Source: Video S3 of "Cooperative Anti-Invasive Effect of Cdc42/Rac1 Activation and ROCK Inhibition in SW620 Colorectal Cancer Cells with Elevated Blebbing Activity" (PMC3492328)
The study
The authors compare human colorectal cancer cell lines for their ability to invade Matrigel and for the activity of the Rho GTPases RhoA, Rac1 and Cdc42 and of the kinase ROCK. They also treat three of the lines (HCT-116, SW480, SW620) with PDGF, used to activate Cdc42 and Rac1, and with Y27632, a chemical inhibitor of ROCK.

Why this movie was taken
It is the untreated control for SW480, a line derived from a colorectal adenocarcinoma; other movies show the other lines and the treated cells. Live cells are filmed at 37°C by differential interference contrast (DIC) microscopy in a single grey-scale panel. There is no fluorescent marker; grey levels reflect optical relief, not a molecule. The caption says one picture every 3 s for 20 min, but the file has 101 frames, fewer than that would give, so the true time per frame is unsure. No clock or scale bar is visible in the first and last frames.

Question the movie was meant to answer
What do the shape and surface of untreated SW480 cells look like, and how do they behave over minutes?

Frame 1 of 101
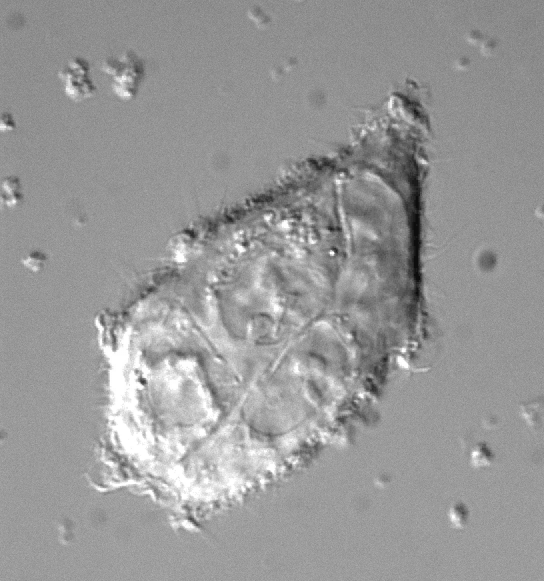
SW480 cells are adenocarcinoma cells that keep part of their epithelial habit, and here about four of them share one compact island. Straight, thin boundaries meet between the cells, so neighbours are pressed together along contacts that are probably cadherin-based, though DIC cannot show the molecules. Large rounded nuclei, some with nucleolus-like bodies, fill much of each cell, and a cluster of granules, probably vesicles or lipid droplets, sits beside the nucleus of the upper central cell.

The cortex under the membrane sets the outline. In cells generally, RhoA acting through ROCK drives myosin II contraction, which rounds cells and can push out blebs, whereas Rac1 and Cdc42 drive actin polymerisation into lamellipodia and filopodia. This untreated movie gives the baseline against which PDGF and Y27632 can be judged.

At the start, the island has no broad, flat lamellipodium. Its long sides are fairly straight between its corners, which suggests tension anchored at adhesions there. The lower left cell already carries wavy, folded ridges at its outer corner, like a membrane ruffle, and a small knob stands at the left shoulder. The rest of the free margin is crowded with small knobs, with fine hair-like projections beyond them that could be filopodia or retraction fibres. The knobs could be small blebs, microvilli or short ruffles; a single frame cannot separate these, but their growth and retraction over time could.

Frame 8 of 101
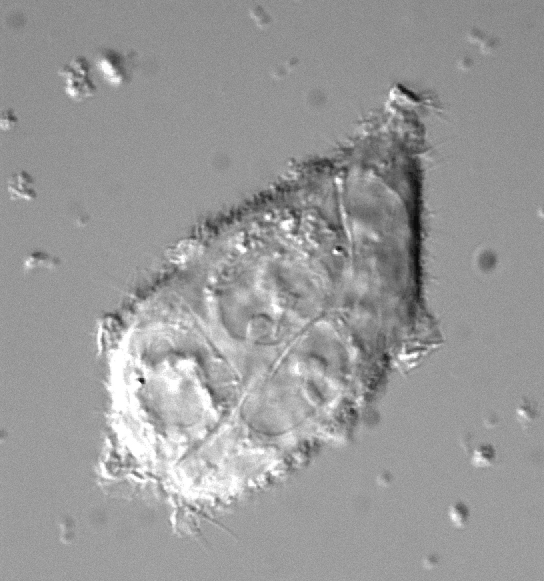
The island is holding its body still while the cell edges remodel quickly, mostly at the corners. The right-hand cell spreads a small fan-shaped sheet at its lower corner: the curved line beside the knob at frame 1 proves to be the sheet's rim, and by frames 5 to 8 the sheet is pleated. The bottom corner pushes out a thin little sheet from about frame 3, with straight spikes beside it. The lower left cell draws in its wavy ridges and starts a faint, thin sheet beyond them by frames 7 to 8. The upper tip refolds into a sharp ridge with fine spikes. Sheets and spikes like these usually come from actin polymerisation, with Rac1 and Cdc42 as likely drivers, though DIC shows neither.

Along the upper free margin, hair-like projections change length and angle within a frame or two, and a long pair has mostly gone by now. That favours free filopodia over retraction fibres, which would stay anchored to the substrate. Much of the fringe now looks like short bristles, more like microvilli or short filopodia than round blebs.

Nuclei and cell-cell contacts barely shift, so this activity is not yet moving the island.

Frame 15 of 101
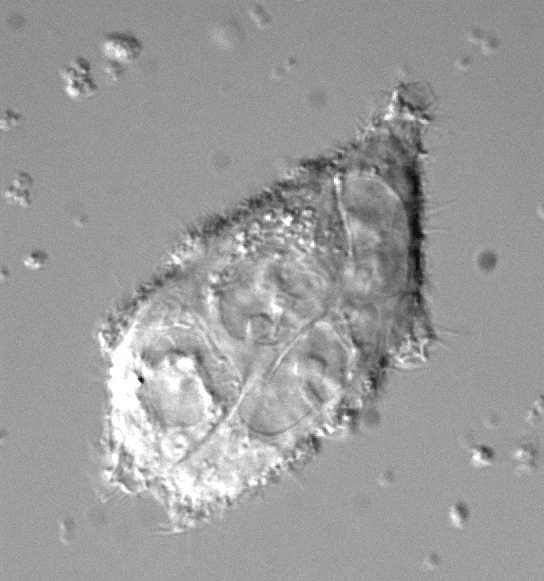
The cells keep recycling their corner protrusions instead of stabilising them. The right-hand cell holds its pleated fan for several frames, then folds it back by frame 13 into a crumpled ruffle with spikes beyond it. The lower left cell spreads its thin sheet to a visible rim by about frames 9 to 12, then draws it into a narrow, angular crease by frame 15. At the bottom corner the little sheet crumples into a bristly fringe, and its spikes give way to ones pointing other ways. Only the upper tip gains a sheet, as its sharp ridge opens into a thin flap edged with spikes. Probably actin polymerisation pushes each sheet out, then retrograde flow, myosin II pulling or weak adhesion lets it collapse; DIC cannot separate these.

The right-hand cell also extends longer, filopodium-like hairs along its straight side, while the fringe elsewhere persists as its individual bristles change. No rounded bulge swells and shrinks like a bleb, which further supports microvilli or short filopodia.

Perinuclear granules rearrange in the upper central cell, but the nuclei and contacts stay put, so the edge activity produces no net movement of the island.

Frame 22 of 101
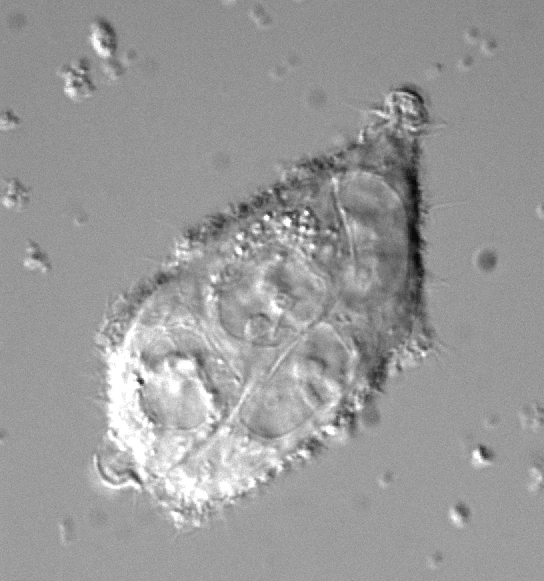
The lower left cell makes the island's most prominent protrusion so far, at the corner where it had just folded a thin sheet into a crease. A faint curved rim appears beyond the crease at about frame 17, fills out into a smooth, rounded lobe by frame 20, and sharpens into a thick crescent by frame 22. The lobe looks thin inside with relief concentrated at the rim, which fits an actin-driven sheet whose edge is lifting into a ruffle. Its smooth outline also leaves a bleb possible, so the earlier case against blebs applies to the bristly fringe, not to this lobe.

Meanwhile the bottom corner draws a stiff, pointed flap sideways along the margin at frames 17 to 20, then loses it to short bristles by frame 22. At the upper tip, the right-hand cell's thin sheet curls into a compact, rounded ruffle, with spikes at its base, and its lower-corner ruffle shrinks to short bristles. Sheets that curl up rather than spread probably adhere weakly to the substrate, though DIC cannot show adhesions.

Nuclei and contacts stay in place, so the corners are acting largely independently, without shared direction.

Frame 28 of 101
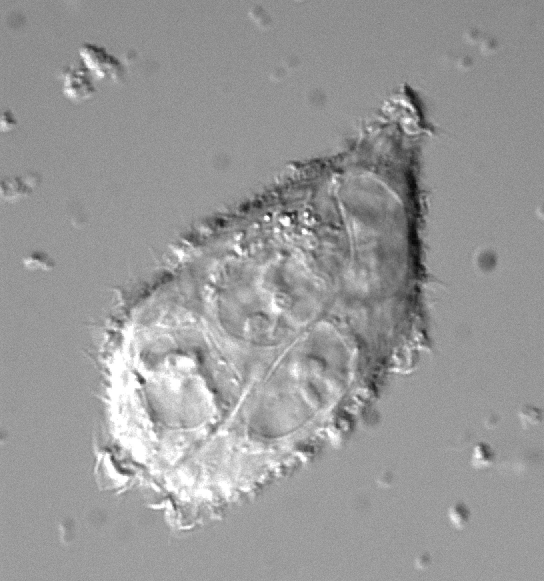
The lower left cell folds its new lobe back instead of spreading it, which helps identify it. The smooth crescent thickens and draws in against the cell body over about three frames, where it stays as a stiff ridge. From frame 27 a second, thin and angular flap pushes out beyond it, edged with fine spikes by frame 28. A retracting bleb would more likely shrink as a smooth dome, so a rim that hardens into a lasting ridge, with a fresh sheet outside it, favours an actin-rich sheet lifting into a ruffle while assembly restarts at the edge. The spikes are probably filopodium-like actin bundles.

Other corners restart meanwhile. The bottom corner, which carried only short bristles, raises a small curved sheet with spikes from about frame 26, and the right-hand cell forms a small rounded fold at its lower corner by frames 27 to 28. Its upper-tip ruffle sharpens back into a pointed ridge, a second turn of the same cycle.

Nuclei and contacts hold their places. Local actin assembly probably keeps restarting at the corners, but no sheet lasts long enough to advance the margin.

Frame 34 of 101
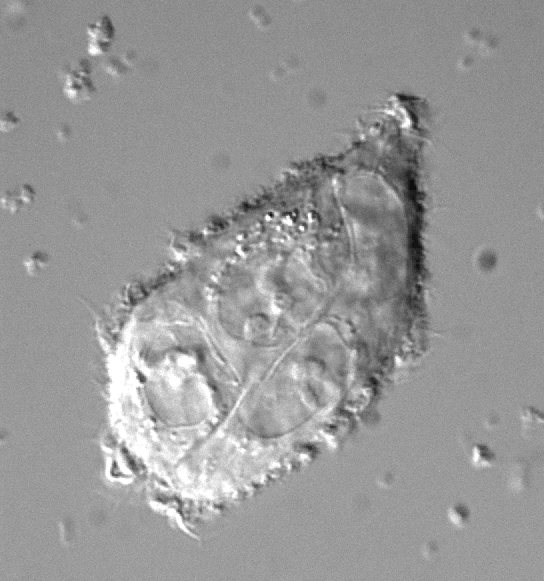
The island folds several corner sheets back at once while drawing another out into a spike, so it still gains no ground. The lower left cell thickens the rim of its new outer flap and pulls it in against the older ridge, so the two close into a narrow, thick-rimmed loop beside the body by frame 34. That collapse through creases, rather than as a dome, again fits a ruffle better than a bleb. The right-hand cell flattens its lower-corner fold to a remnant, and its upper tip shortens from a pointed ridge to a blunt one with spikes at its base.

At the bottom corner, the small curved sheet narrows from about frame 31 into a long, bent blade. Actin bundling within a folding sheet could produce this, but so could a sheet turned edge-on.

Along the lower left cell's outer margin, a tuft of longer, filopodium-like hairs appears by frame 34. Perinuclear granules keep rearranging. The contact with the upper central cell shows as a clearer double line, perhaps from a slight tilt or focus change; the cells stay joined.

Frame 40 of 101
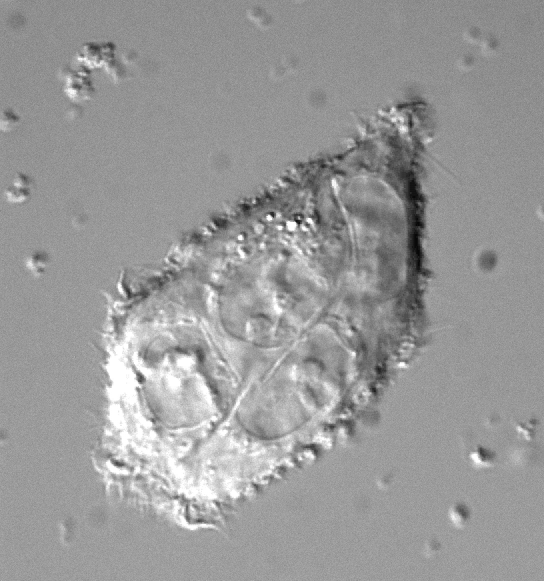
The island raises its protrusion again at the left shoulder, where the lower left and upper central cells meet the free margin. This site carried a small folded knob early on and had since settled to short bristles. A small fold lifts there from about frames 34 to 36 and becomes a V-shaped pair of stiff spikes by frame 38, perhaps actin-rich ribs of a tiny ruffle. DIC does not show which cell makes it.

At the bottom corner, the bent blade multiplies into several curved ribs by frames 36 to 37, then opens into a small sheet with a smooth rim by frame 40. This favours the earlier blade being a folded sheet seen edge-on, rather than a single actin bundle.

The lower left cell's loop flattens into a narrow slit, while fine parallel, filopodium-like hairs extend along the margin towards the bottom corner. The right-hand cell's tip roughens, and a long thin hair appears beside it. With nuclei and contacts still in place, actin assembly is probably being redistributed locally without polarising the island.

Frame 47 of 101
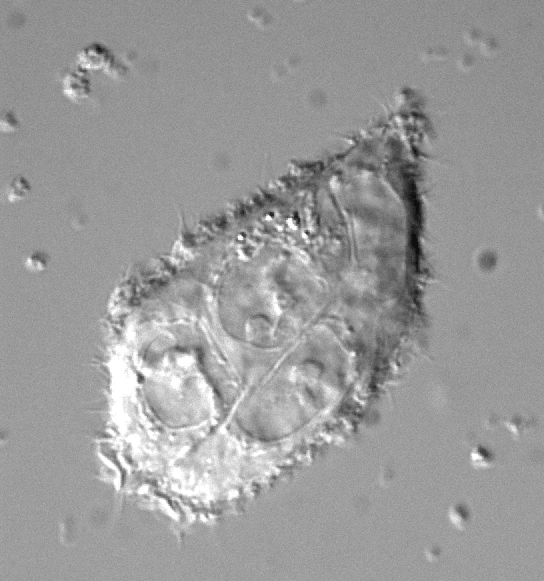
The island takes down the protrusions it had just built and rebuilds at neighbouring sites, so the turnover continues without net spreading. The bottom corner crumples its smooth-rimmed sheet within about three frames, while a thin sheet spreads along the margin between it and the lower left corner at frames 41 to 43. That sheet in turn buckles into short, stiff folds by frames 44 to 46. The lower left cell turns its narrow slit into a thick, zigzag ridge by frames 45 to 47, with a long hair trailing from it. These look like ruffles buckling upright, probably as continued actin assembly meets weak adhesion or inward pull.

At the left shoulder, the V-shaped spikes broaden into a lumpy, rounded fold, which supports their being ribs of a small ruffle. Its texture argues against a smooth bleb. The long hair beside the right-hand cell's tip gives way to a stiffer one at another angle, itself shorter by frame 47, and new hairs rise from the upper free margin, consistent with short-lived filopodia.

Nuclei hold their places; the sharper central contact is probably a small focus change rather than junction remodelling.

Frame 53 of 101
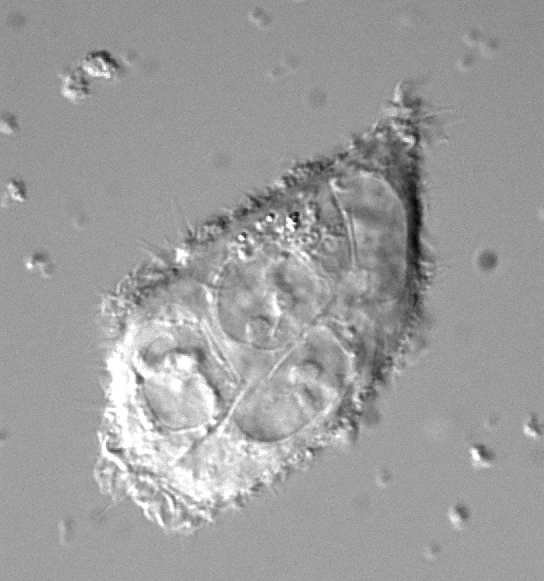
The lower left cell and its neighbour at the bottom corner now ruffle together along the margin between them, instead of each corner flaring alone. The lower left cell keeps its zigzag ridge but shortens it against the body from about frame 50, while a new pleated flap opens outside it by frames 52 to 53. Short folds toward the bottom corner enlarge from frame 49 into overlapping loops. By frame 53 a nearly continuous, pleated band joins the two corners. Probably actin assembly has spread sideways along this edge, with Rac1 a likely driver, but the band stays crumpled and narrow, so it is not a flat lamellipodium gaining ground.

The left shoulder's lumpy fold loosens into a ragged fringe, with long hairs rising from the upper margin nearby. At the upper tip, the right-hand cell sharpens its blunt ruffle again and extends several long, straight hairs outward by frames 50 to 53, probably filopodia. The hair at the lower left corner gives way to one at another angle, fitting a mobile projection better than an anchored retraction fibre.

Contacts hold, and no nucleus moves noticeably in this interval.

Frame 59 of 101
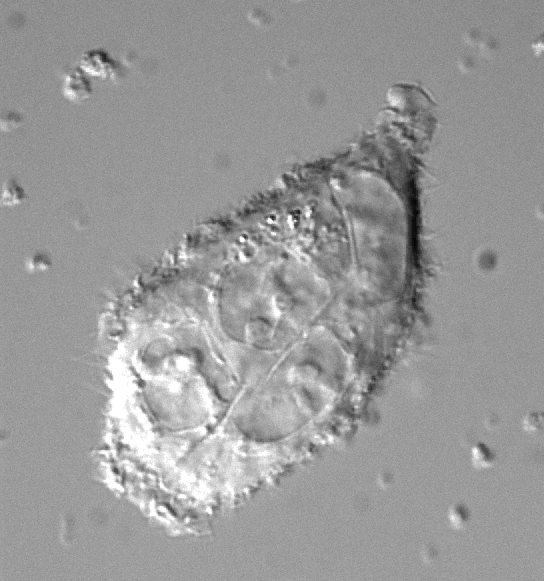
The right-hand cell now puts out the island's most prominent protrusion, while the shared ruffle at the opposite end subsides. At the upper tip, the sharp ridge rounds up and swells from about frame 56 into a smooth lobe, which has a thin, crescent-shaped rim by frame 59. Below it, a crumpled sheet occupies the side where long hairs had projected, perhaps because membrane and branched actin filled in between filopodia. The lobe resembles the lower left cell's earlier one, which later folded like a ruffle, so an actin-driven sheet is likely. Its smooth dome still allows a bleb; how it retracts should help decide.

Along the lower margin, the pleated loops flatten into a lower, ragged band, leaving a small, thin flap at the bottom corner. The side-by-side ruffling was therefore brief and did not become a stable leading edge. The left shoulder's fringe also compacts, and the long hairs above it are mostly gone.

Contacts stay in place, but the nucleus of the lower neighbour has been creeping slowly toward its contact with the lower left cell, by under a tenth of its length since the start. Its internal bodies shift with its outline, so this is probably a real displacement and not only focus.

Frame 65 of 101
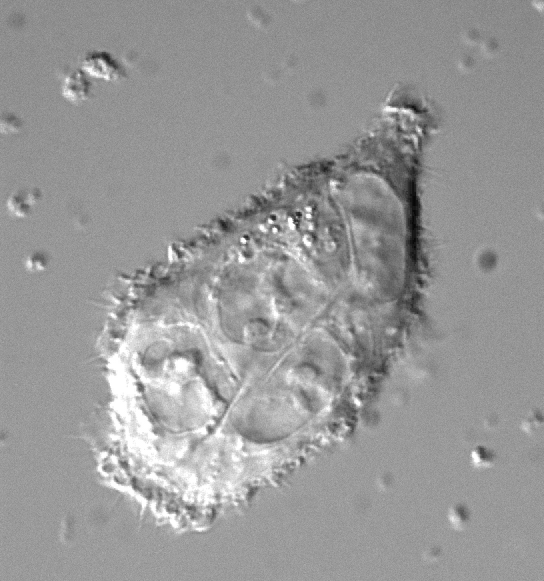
The right-hand cell folds its tip lobe back, which largely settles what the lobe was. From about frame 60 the dome's thin rim flattens and sharpens, becoming a stiff ridge across the tip by frame 61. A thin cap then appears beyond this ridge at frames 62 to 63 and gains spikes at its sides by frame 65, while the crumpled sheet below draws in. A retracting bleb would more likely shrink as a smooth dome, so an actin-rich sheet lifting into a ruffle fits better, as with the lower left cell's earlier lobe. The cap shows only after the ridge has formed, so it is probably a renewed sheet rather than the ruffle's far side.

Along the lower margin, the thin flap disappears and the edge breaks into small rounded loops, with straight, filopodium-like spikes projecting between the two corners by frame 65. The loops are probably ruffle crests, though tiny blebs remain possible. Boundaries around the lower left cell look crisper, probably a focus change, and the contacts stay in place.

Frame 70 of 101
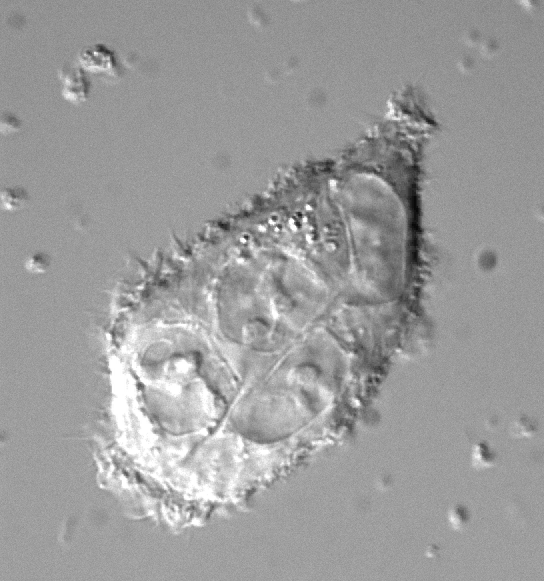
The island swaps its broad folds for spikes on one side while restarting a thin sheet on another. At the upper tip, the right-hand cell spreads a thin flap sideways at frames 66 to 68, beside the cap beyond its ridge, then folds both back. By frame 70 cap, flap and ridge form one compact, pleated tuft with a sharp, pointed outer edge, so this outgrowth too ends as a folded ruffle and the tip gains no ground.

Along the upper free margin near the left shoulder, short bristles give way by frame 68 to longer, tapered spikes that are still there at frame 70. They are probably filopodia or narrow ruffle ribs, built by bundled actin. The lower left corner extends a long, straight hair.

Between the lower left and bottom corners, the small loops and straight spikes give way to a thin, smooth-edged flap by frame 70. Loops merging into a sheet would suit ruffle crests better than separate blebs, although the merging itself is not resolved.

Nuclei show no obvious movement, and the central contact's longer visible line is probably a focus effect.

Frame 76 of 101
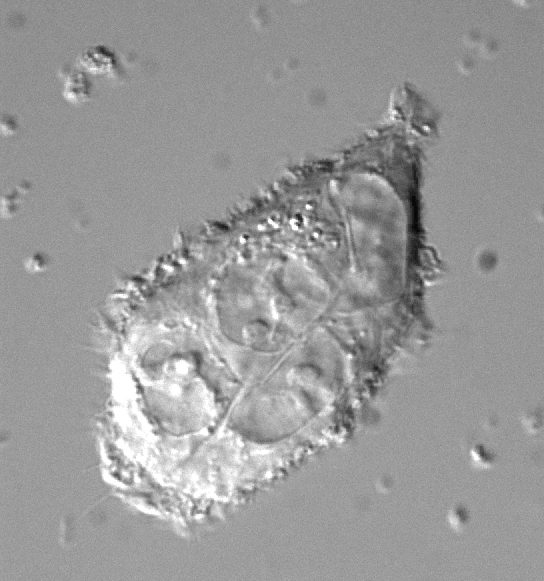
The right-hand cell builds its first larger sheet on its straight outer flank, which had carried bristles, hairs and, lately, short narrow pleats. A thin-edged fold appears beside its nucleus by about frames 72 to 73 and crumples into small, sharp loops by frames 75 to 76. Actin assembly can therefore restart away from corners, though this is again probably a ruffle buckling soon after it forms. At the tip, the same cell reopens its pleated tuft into a thin, smoother-edged sheet from about frame 74, another turn of the extend-and-fold cycle.

Along the upper free margin, the tapered spikes near the left shoulder shorten into lumpy folds, leaving one spike cluster; this suits ribs of small ruffles better than independent filopodia. The lower left cell draws its corner flap into a sharp-rimmed, layered fold, and its long hair gives way to one at a steeper angle.

Perinuclear granules keep shuffling while the contacts hold, so protrusion remains scattered and unpolarised.

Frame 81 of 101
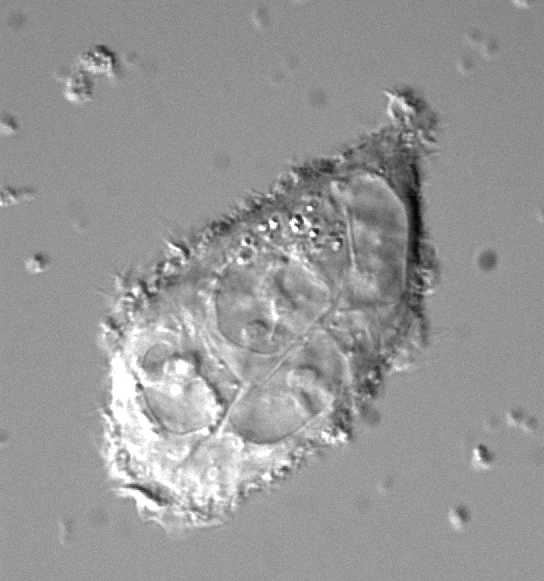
The lower left cell and its neighbour at the bottom corner fold one sheet up while spreading another beyond it. The layered corner fold merges into a thick, sharply shadowed ridge by about frame 80, and a thin, smooth-edged sheet widens outside it along the margin to the bottom corner by frame 81. The older ruffle has probably been carried inward while actin assembly, perhaps Rac1-driven, renews the edge. This is a small lamellipodium-like advance; whether it adheres will decide if it lasts.

The right-hand cell folds its tip sheet again, into a roughened tuft with a bright, pointed crest, and its flank loops compact into a low, lumpy fold, as expected of a buckling ruffle. Fine hairs, probably filopodia, extend from its lower corner and around the left shoulder, while the lower left corner loses its long hair.

Perinuclear granules keep rearranging, but nuclei and contacts hold, so the island is still not migrating.

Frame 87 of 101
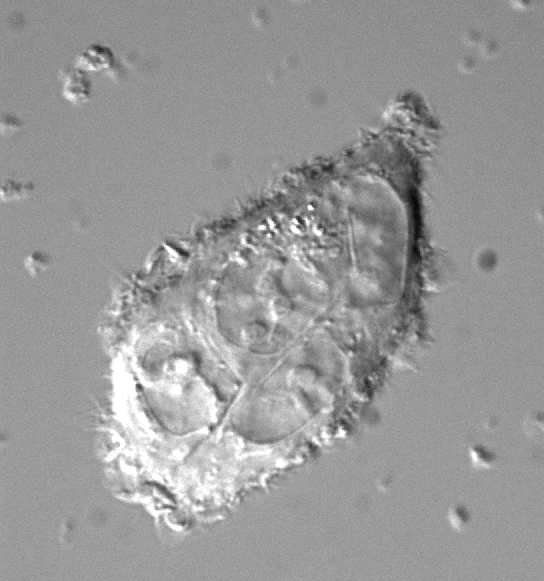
The lower left cell and its neighbour at the bottom corner fail to hold the sheet they had just spread. Its smooth rim buckles into a bright, angular ridge by frames 83 to 84, and by frame 87 it has curled into a small, thick-rimmed loop at the bottom corner. This answers the question left open at frame 81: the advance was another ruffle, probably too weakly attached to resist retrograde flow or myosin II pulling. The older ridge behind it persists but softens, while the lower left corner starts a new rounded, thin flap and longer, filopodium-like hairs fan out above it.

On the upper free margin, the lone spike cluster near the left shoulder broadens from about frame 84 into a smooth-edged fold with a sharp crest, again suggesting that those spikes were ruffle ribs. The right-hand cell loses its bright tip crest to a blunter, rough tuft, and its flank fold thins to spikes.

Nuclei and contacts hold, so turnover still yields no migration.

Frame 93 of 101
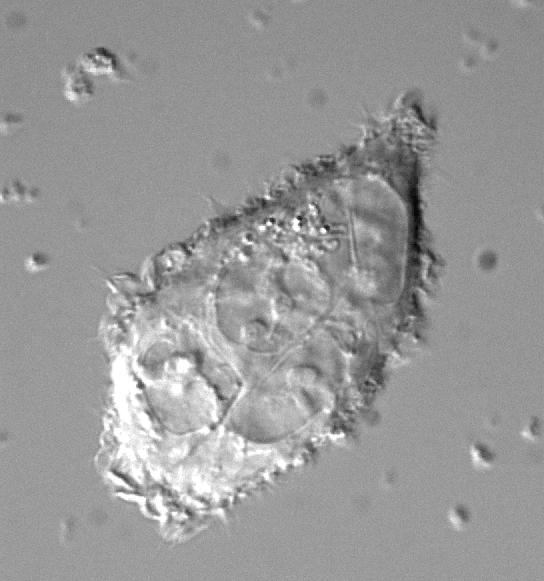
The island passes its ruffling from one stretch of the left margin to the next, still without advancing. On the upper free margin, the sharp-crested fold relaxes into a low, rounded lump, while the left shoulder beside it sprouts spikes by about frame 90. These become a pleated fold by frames 92 to 93, a long hair beside it, again as if spikes and sheet were parts of one actin-driven ruffle.

The lower left cell buckles its new thin flap into stiff, angular ridges from about frame 90, and its fan of hairs shortens. Beyond the old loop at the bottom corner, a thin flap with fine spikes becomes clearer, so assembly probably restarts outside the folded membrane.

The right-hand cell briefly flares its flank into a pointed sheet around frames 88 to 90, then compacts it into lumps. At its tip, the tuft stays rough while filopodium-like hairs fan from its base.

Perinuclear granules rearrange, but nuclei and contacts hold. Inward pull or weak adhesion probably still cancels each local push.

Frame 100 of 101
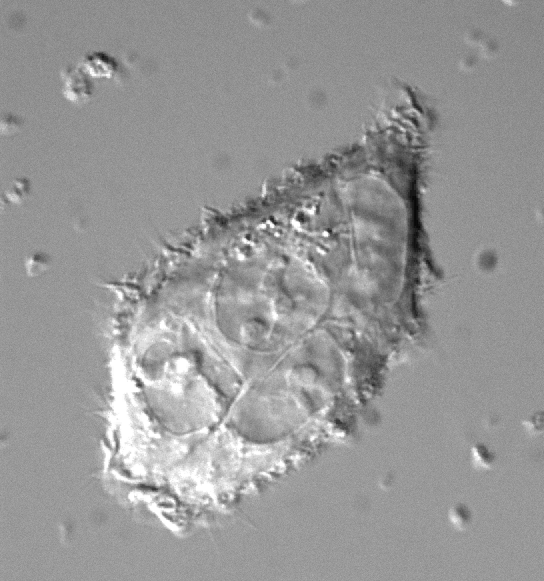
The island ends the movie as it began, remodelling its edge vigorously without spreading or moving. The two lower cells fold the bottom corner's thin flap into a stiff, bright-rimmed ridge by about frames 97 to 98, another sheet lost to ruffling, and long straight hairs, probably filopodia, radiate beside it by frame 100. On the upper free margin, the low rounded lump gives way to angular, spiky folds by frame 97, while the left shoulder's pleated fold breaks into a spray of spikes. The right-hand cell thins its lumpy flank and draws out a dark, pointed fold with fine hairs by frames 98 to 100; its tip stays a pleated tuft.

Untreated SW480 cells here thus show short-lived ruffles and filopodium-like spikes, no lasting lamellipodium and no clear bleb cycle. Rac1- and Cdc42-driven actin assembly is the likely engine, with contractility perhaps restraining it, but this control alone cannot test either. The contacts have held throughout and the island's outlined area has stayed within about 2% of its starting value. Inside it, two nuclei have crept toward the central contact, by roughly a tenth of their size: the lower neighbour's and, at its lower edge, the upper central cell's.

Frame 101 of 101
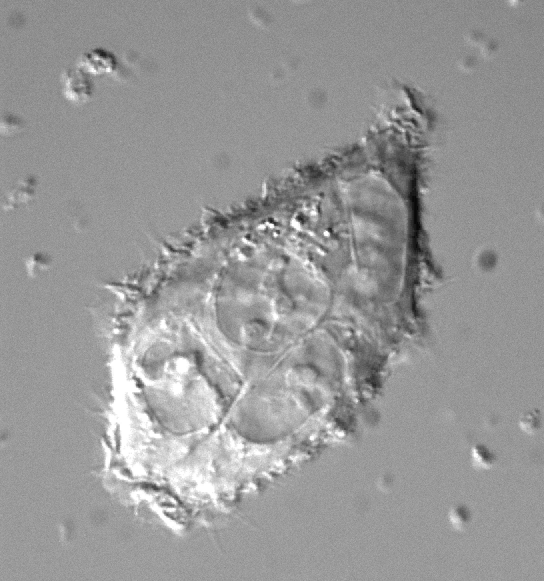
The island does not visibly change its behaviour in this last single-frame step. The ridge at the bottom corner, the spikes at the left shoulder, the right-hand cell's pointed flank fold and its pleated tip all persist with only slight refolding, while fine hairs along the margins differ a little in angle and clarity. The ruffles therefore outlast one frame interval, in keeping with the several frames they have taken to build and fold throughout, whereas the thinnest hairs, probably filopodia, can shift from one frame to the next.

Nuclei and the straight contacts between cells stay in register, so the remodelling remains confined to the free edge. The movie stops with these protrusions still in place, so their fate is unknown, and nothing here changes the reading of an active but non-migrating, unpolarised island.

